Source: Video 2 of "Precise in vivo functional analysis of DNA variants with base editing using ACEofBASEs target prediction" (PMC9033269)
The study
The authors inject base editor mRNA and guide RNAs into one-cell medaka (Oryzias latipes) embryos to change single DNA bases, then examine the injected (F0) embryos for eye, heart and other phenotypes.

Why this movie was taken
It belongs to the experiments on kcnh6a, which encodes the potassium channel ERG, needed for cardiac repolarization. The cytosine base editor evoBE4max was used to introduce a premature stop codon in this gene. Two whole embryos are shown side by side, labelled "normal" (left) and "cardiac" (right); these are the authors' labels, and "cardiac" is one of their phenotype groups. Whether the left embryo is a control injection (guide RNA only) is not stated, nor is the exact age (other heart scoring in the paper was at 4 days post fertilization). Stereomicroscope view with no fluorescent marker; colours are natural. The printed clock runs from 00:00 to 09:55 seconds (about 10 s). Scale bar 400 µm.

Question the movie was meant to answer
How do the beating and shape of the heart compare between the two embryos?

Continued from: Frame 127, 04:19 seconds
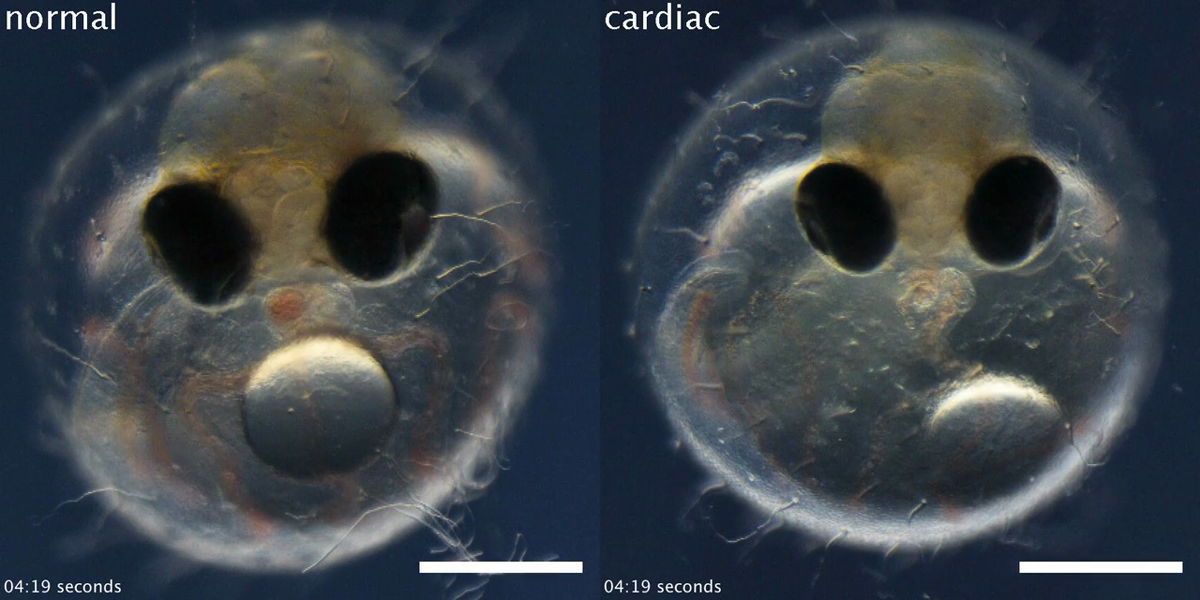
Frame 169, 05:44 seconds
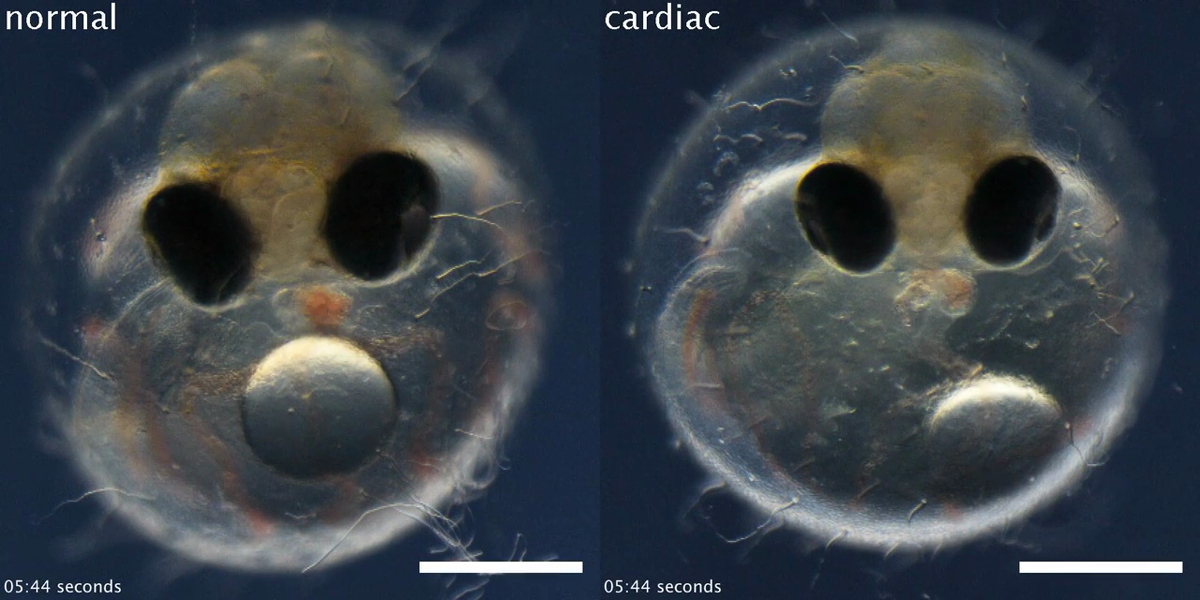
The normal heart keeps strict one-to-one coupling. Red cells packed in the atrium at 5:11 stretch across both chambers at 5:16 and form a compact ventricular pool by 5:21. The atrium refills from about 5:25 while the ventricle still holds its load; by 5:35 the ventricle has emptied, and the loaded atrium then waits until 5:44. Packed ventricles at 4:19 and 5:21 are about 1.03 s apart, or two beats of 0.5 s, so ventricular recovery keeps pace.

The cardiac embryo's probable atrium runs just as steadily. Its short, red lobe at 5:11 shrinks to a paler ring, lengthens toward the yolk into a crescent, and is drawn up full again at 5:44, about 0.6 s later. The knot's faint tint rises once with each atrial beat, just as the lobe shrinks, but forms neither a dense load nor a forceful squeeze. No atrial beat is missed and no beat is skipped in that tint, so neither pacemaker failure nor the two-to-one block known from partial ERG loss in zebrafish [PMC7844309] shows here; a persistent ventricular fault is more likely. Lost ERG current would fit, but this view cannot exclude a malformed or narrowed passage.

Red cells keep moving forward through the cardiac embryo's yolk veins at about 60–80 µm/s, so a small net output continues.

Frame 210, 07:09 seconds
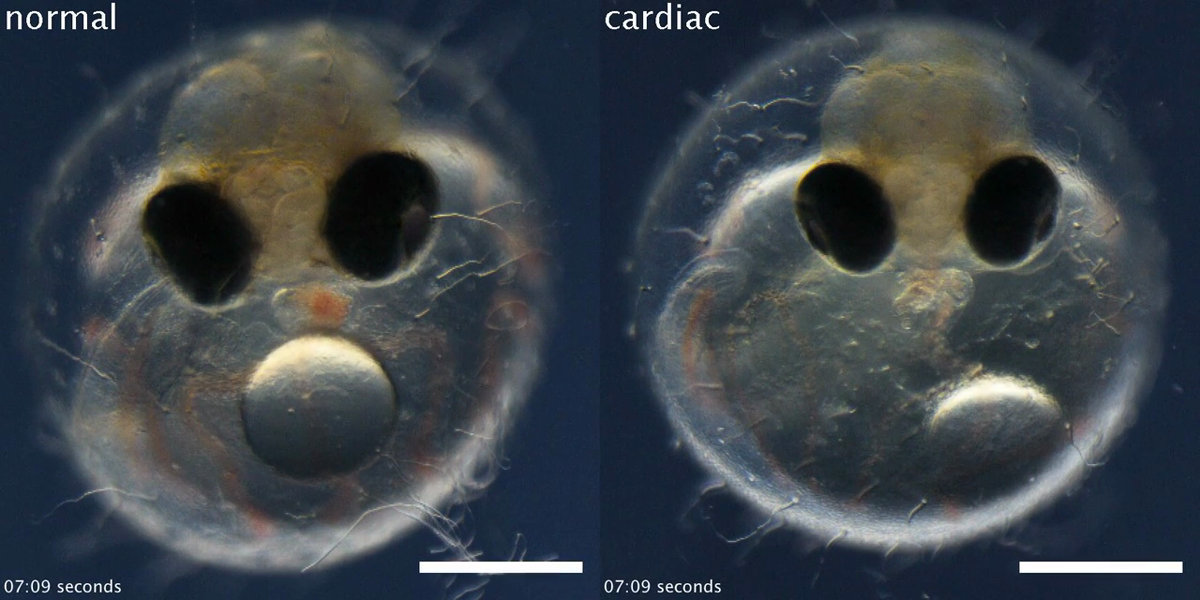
Both embryos hold their rhythms over this 1.4 s, and neither heart changes state. The normal atrium keeps its packed red cells through 6:46, sends them across at 6:50 and has filled the ventricle by 6:55. At 7:00 the atrium is already refilling while the ventricle is still dense, and by 7:05–7:09 the blood is back in the atrium. Packed ventricles at 3:18 and 6:55 are about 3.6 s apart, or seven beats of 0.52 s, each with the ventricle recovered in time.

In the cardiac embryo, the probable atrium gathers a crescent by 6:46–6:50, draws up into a red lobe at 6:55–7:00, pales at 7:05 and lengthens toward the yolk by 7:09. The knot beside it still neither fills densely nor squeezes. Similar lobes since 4:00 give about 0.59 s per beat, roughly 100 per minute, so this heart is steadily slower than the normal one. That could be ordinary variation between embryos or a mild pacemaker effect, but the regular atrium still places the main fault downstream.

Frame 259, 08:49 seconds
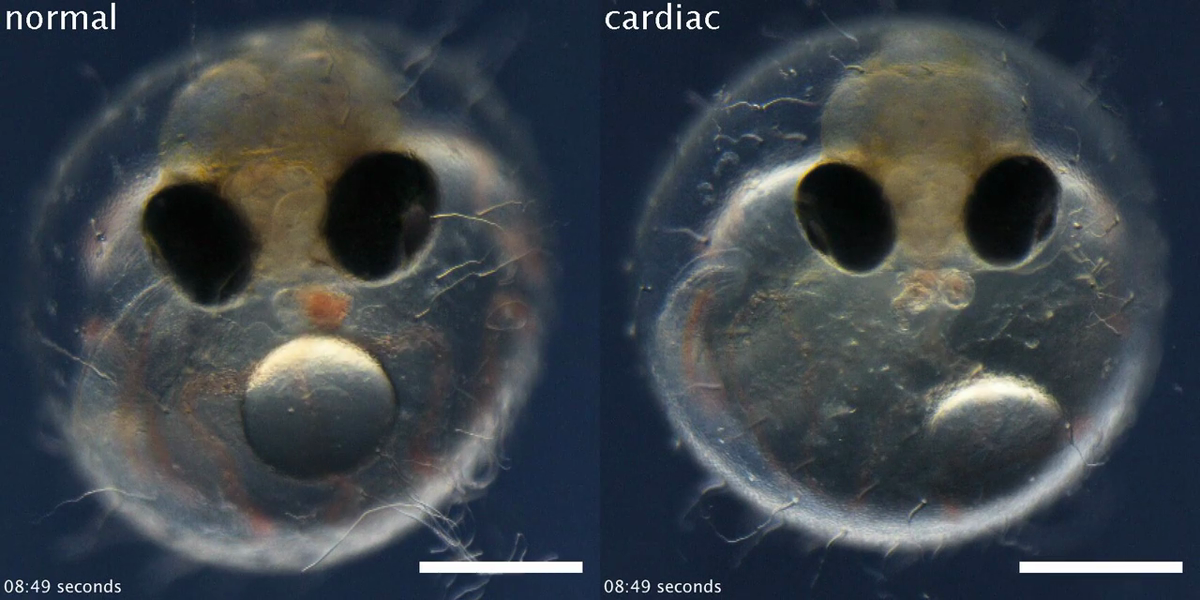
Neither heart changes state over this 1.7 s, so the cardiac defect looks stable rather than an intermittent arrest. In the normal embryo, red cells leave the loaded atrium between 8:16 and 8:20 and pack the ventricle by 8:25. The ventricle holds them through 8:30, then empties as the atrium refills between 8:34 and 8:44. Packed ventricles at 6:55 and 8:25 are 1.5 s apart, or about three beats of 0.5 s, so ventricular recovery still keeps pace.

The cardiac embryo's probable atrium lengthens into a funnel by 8:25–8:30, gathers a crescent of blood, draws up into a red lobe at 8:44 and pales to a ring at 8:49. Matching pale rings at 7:05 and 8:49 fit three beats of about 0.58 s, supporting the slightly slower rate. The neighbouring knot is weakly blood-tinted as the atrium squeezes, so a little blood probably reaches it, but it neither swells nor ejects visibly. That fits a ventricle silenced by failed repolarization, though a malformed chamber or narrow passage remains possible.

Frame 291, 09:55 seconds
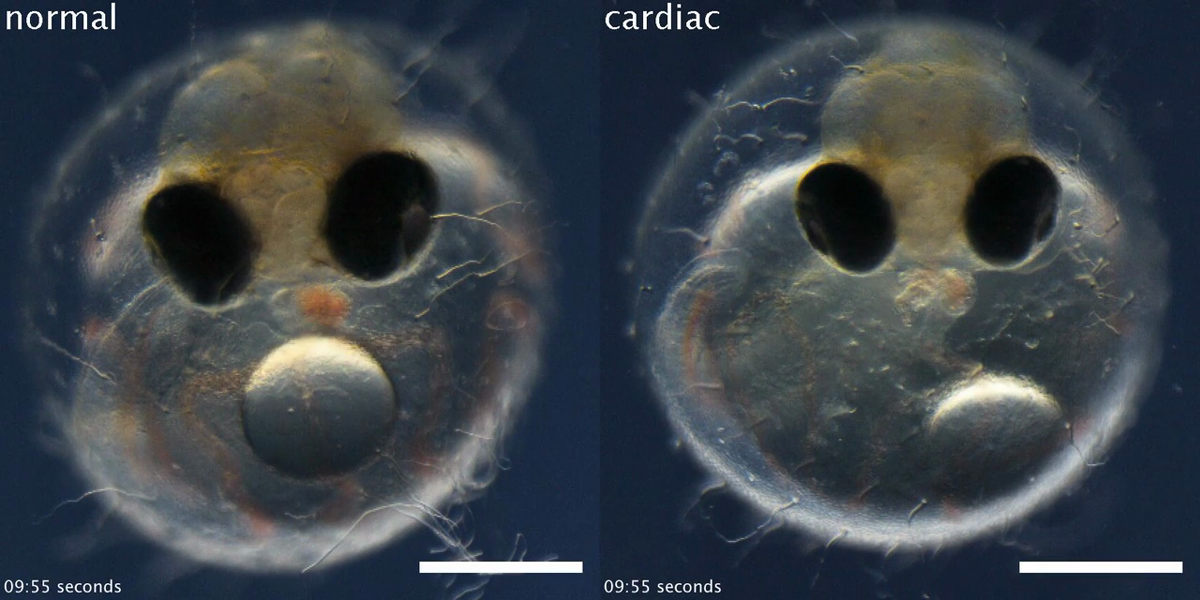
The recording ends with both hearts keeping their own steady rhythms. In the normal embryo, the loaded atrium contracts between 9:22 and 9:31, leaving red cells packed in the ventricle. By 9:36 the atrium is refilling, and by 9:50 the ventricle has emptied and the atrium is loaded again. Packed ventricles at 8:25 and 9:31 are about two beats apart, so each ventricle recovers in time.

The cardiac embryo's probable atrium pales to a ring at 9:26, lengthens toward the yolk, gathers a crescent of blood and is drawn up again at 9:55. Across the recording it beats about 101 times per minute against 115 in the normal embryo, a steady difference of about 12 percent. The knot beside it still never fills densely or ejects visibly, yet red cells continue forward through the yolk veins at about 60 µm/s.

The whole recording thus shows a working pacemaker and atrium with little visible ventricular action, as expected if lost ERG current prevents ventricular repolarization. Because blood still returns, the ventricle probably lets some through, either as a passive conduit pushed by the atrium or by contractions too weak to see. Its small, misshapen form could be a consequence of silence or itself impede filling; electrical or calcium recordings would distinguish these.

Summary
The heart of a fish embryo takes in venous blood from the yolk, loads it into the atrium, passes it to the ventricle and ejects it. ERG potassium current ends each action potential so that the muscle can relax and fire again. In the normal embryo, red cells pack the probable atrium (0:00, 0:33), cross in about 0.15 s (4:10–4:19), fill the ventricle and leave as the atrium refills (5:21–5:44). Reading the clock's last digits as sixtieths, the beat is 0.52 s throughout, about 115 per minute.

In the cardiac embryo, the probable atrium keeps contracting every 0.59 s, about 101 per minute. It lengthens toward the yolk, gathers a crescent of blood, squeezes it up from the inflow end into a rounded lobe, then shrinks to a pale ring (0:23–0:33; 7:09; 8:16–8:49; 9:26–9:55). The small knot beside it, probably the ventricle, takes only a faint tint as the lobe shrinks and shows no visible squeeze. Red cells nevertheless move steadily forward through its yolk veins at about 60–80 µm/s. A twitch moved this embryo at 3:23–3:27 without lasting effect on the heartbeat.

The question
The movie answers this partly. The shape difference is clear: the normal heart has two chambers that fill deeply in turn (4:10–4:19, 5:11–5:44), while the cardiac heart is a pale funnel with a small knot (0:00, 9:36). The beating difference is fairly clear: both atria beat regularly, but only the normal ventricle visibly fills and empties (6:46–7:09, 8:16–8:49). A silent ventricle fits lost ERG current and matches zebrafish, where complete loss silences the ventricle [PMC7844309]; no two-to-one pattern appears. Continued venous return makes a completely blocked passage unlikely, but the movie cannot show repolarization, rule out a narrowed passage, or detect weak ventricular contraction. Chamber identities are inferred from position and sequence. With one embryo per group and no genotype, cause and frequency stay open.

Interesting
1. The cardiac atrium seems spared but beats about 12 percent slower. Atrial cells may rely on other potassium channels, or the edit may be mosaic. I am sure of the rates in these two embryos but not that the edit caused the difference. Voltage imaging of both chambers in genotyped embryos and stable mutants would test this.

2. Blood still circulates without visible ventricular pumping. Red cells file forward through the cardiac embryo's yolk veins toward the heart (0:33–2:07, 4:19–9:55), whereas the silent heart in the companion tnnt2a movie shows no moving vein blood. The atrium may push blood through a passive ventricle. The inflow strand also reddens as the atrial lobe shrinks (0:23–0:33, 4:05–4:10), so some blood may slosh back next to the heart. I am confident of the forward flow, but not of its route through the heart or of the backflow. Faster imaging of labelled red cells through the valve and outflow would show both.

3. The cardiac embryo twitches at 3:23–3:27. The tail tip jerks back along the yolk, recovers partway over about half a second and keeps a new position; smaller tail movements occur near 1:27 and 6:17. Muscle activity thus persists despite poor pumping, perhaps helped by the residual flow and because embryos this small get oxygen by diffusion, as known in zebrafish [PMC7844309]. I am confident of the movement but not of that explanation. Movement counts and low-oxygen tests across many siblings would help.

